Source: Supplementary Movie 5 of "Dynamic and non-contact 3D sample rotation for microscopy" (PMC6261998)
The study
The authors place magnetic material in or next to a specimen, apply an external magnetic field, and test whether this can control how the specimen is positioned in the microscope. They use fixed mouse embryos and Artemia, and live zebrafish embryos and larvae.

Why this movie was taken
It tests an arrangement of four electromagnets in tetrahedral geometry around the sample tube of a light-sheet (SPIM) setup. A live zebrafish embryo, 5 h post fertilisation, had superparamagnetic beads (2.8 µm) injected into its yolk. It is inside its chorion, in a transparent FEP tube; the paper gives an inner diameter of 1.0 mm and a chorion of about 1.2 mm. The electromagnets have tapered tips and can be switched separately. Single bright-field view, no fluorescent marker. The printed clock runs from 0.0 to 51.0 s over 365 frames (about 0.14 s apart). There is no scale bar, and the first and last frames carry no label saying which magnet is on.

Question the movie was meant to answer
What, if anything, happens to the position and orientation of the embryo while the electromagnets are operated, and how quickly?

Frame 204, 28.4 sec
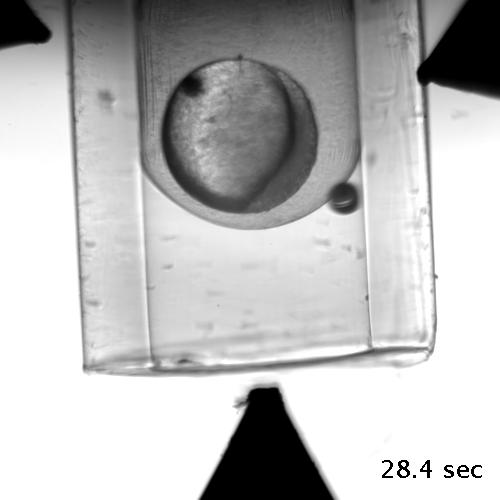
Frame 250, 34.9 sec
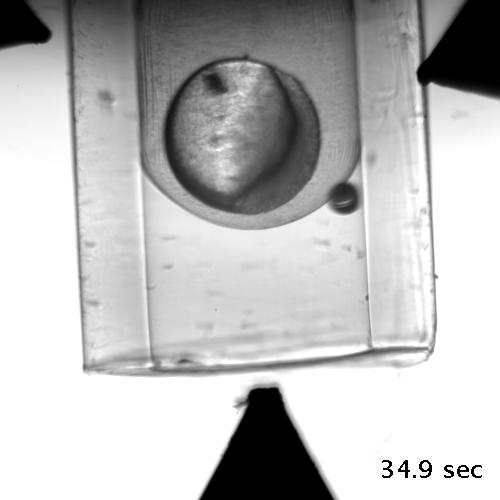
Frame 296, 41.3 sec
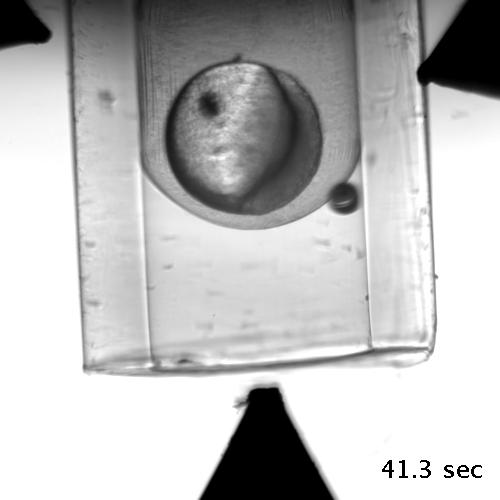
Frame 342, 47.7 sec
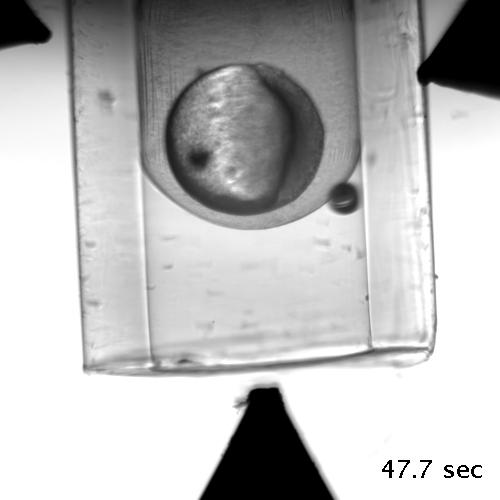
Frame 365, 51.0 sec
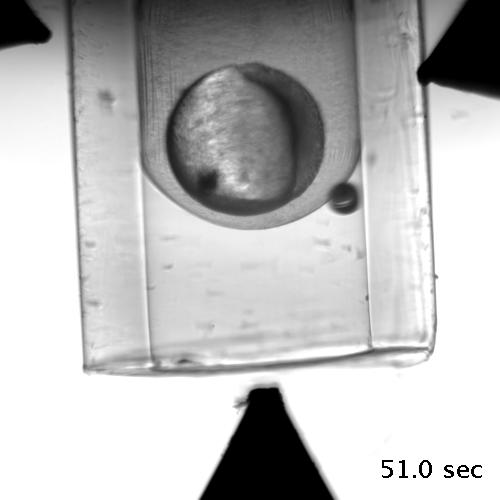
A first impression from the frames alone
The slow final turn may be gravity acting on the dense bead mass after a holding magnet switched off, not the lower magnet. Seen: after near rest at about 39 s, the beads start abruptly and then descend along the tube at a nearly steady 6-7°/s, with almost no movement of the embryo's centre. The movie also opens with the beads at the lowest point. Inference: if the tube hangs vertically, a heavy off-centre load would fall this way. Its gravitational torque is near maximal and nearly flat while the load is level with the centre, which fits the plateau. My notes rejected gravity because the start was abrupt, but releasing a load held up by a magnet also starts abruptly. A rough estimate, assuming a packed bead mass about 80-90 µm wide and water-like fluid, gives a bead weight of the order of 1 nN or less and a viscous load at 6-7°/s of the same order. The first frame could then be a gravitational rest pose. If so, active control of the third direction is not shown here.

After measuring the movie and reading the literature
Final embryo turn: weight alone unlikely the cause
The last slow turn of one bead-carrying zebrafish embryo is real, and its timing does not match a heavy bead load simply falling; a pull from the bottom magnet, as the authors describe, is the likelier cause, although weight may help and the current was not recorded.

No current log exists for this movie, and no run with magnets off and beads uppermost in this tube, so the cause of the turn is inferred. What is seen is one turn of one embryo.

The turn is real. After almost resting near the top, the dark bead clump starts abruptly at frame 282-283 and travels about 84 degrees to the lower side, while the embryo's centre shifts under 2 pixels. It runs at about 10 degrees per second for 1.5 s, then 6-7.5.

The first reader's geometry is sound: the tube is inserted from the top, so image-down is very probably down. Bead weight cannot be settled from the pixels: the paper's nominal 1000 beads give about a tenth of the torque needed, a solid clump of the apparent size a few times too much.

Three things speak against weight alone. A falling load should slow after passing level, to 0.88 of the level rate; the measured ratio is 1.06 (interval 1.04-1.09), with the same sign at four of four assumed bead radii. In two of two holds with a visible magnet tip, beads rest slightly above the tip direction instead of 4-6.5 degrees below it; the third hold has no visible tip. And the authors' magnet-off kymograph shows a retraction under 10 s, then a pose stable for over a minute, perhaps in another embryo.

Some results go the other way. A mixture of gravity and a steep magnetic law fits as well as a gentle magnetic law, with gravity then the larger share. A steep magnetic law alone fits poorly. A straight-line slope test was inconclusive. Turning speeds do not rank by tip distance: the M1 turn reached 33 degrees per second although that tip is farther than M3's. So the data exclude neither a gravity share nor fix the magnetic law.

The source paper gives an ordinary account: the four magnets were switched in sequence in this movie, and Fig. 3b labels the beads-down pose 'M4 on'. Small whole-image jolts appear at three hand-overs, including this one; a manual switch is mentioned, but the link is a guess.

I put M4 being on at about 85%, with or without help from weight, and weight alone at about 7%. The nearest paper opened is the source itself (PMC6261998); an electrorotation study (PMC10537415) turns embryos by another force and does not test gravity. What is left as new is a measurement that mostly removes the proposed concern for this one turn, with no new biology.

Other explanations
(a) Gravity alone after M2 is released (first reader): about 7%. For: tube inserted from the top, motion is image-down, the weight is enough if the visible 114 um clump is solid. Against: rate curve, no sag (2 of 2), paper's off-state stability. (b) M4 plus gravity: lies inside the 85%; not excluded and fits as well as M4 alone with a gentle law. (c) Retraction after M2 off, no M4: about 5%. For: fast first 1.5 s (10.2 against 5.2 deg/s for gravity). Against: the paper's retraction ends within 10 s, this turn keeps its speed for about 11.7 s. (d) Natural righting, animal pole up (orientation stated in the paper): about 3%. For: the cap tilts somewhat upward. Against: no free-righting rate available; abrupt start.

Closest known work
PMC6261998 (source; opened): the same turn in the same movie, attributed to switching magnets, plus an off-state stability test; it does not time the M2-to-M4 turn or consider bead weight in the parts read. PMC10537415 (opened at passages): zebrafish embryos turned by rotating electric fields with viscosity-limited speed; no magnetic load and no gravity test. PMC4133173 (listed only, a check, not opened): density of marine fish eggs. Left as new: only the rate-curve and sag measurements, which argue against the proposed reading; no new biology.

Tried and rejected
First outline fit locked on a larger circle; replaced in a check. First bead tracker jumped to other dark pixels; replaced in a check. A check's magnet fits used a wrong M4 tip position (y=424); corrected to y=388 in checks. Tip-distance ranking of speeds was dropped as evidence because M1 breaks the order. Hidden current log in tip displacement: no M4-specific step at frame 281, only whole-image jolts near frames 98-100, 180 and 282; a hand on the manual switch is a guess. Torque estimate cannot decide: 1000 beads give 0.07-0.13 of the viscous torque at 6.5 deg/s in water, a solid 85 um clump 1.1-2.2, a 110 um clump 2.4-4.9. Movie 3: beads of 4 of 4 embryos are still before the magnet arrives and point different ways, but for only about 60 file frames with unknown gravity axis; tracking of the third embryo failed after about frame 110. Not used as a test. Movies 4 and 6 do not test it.

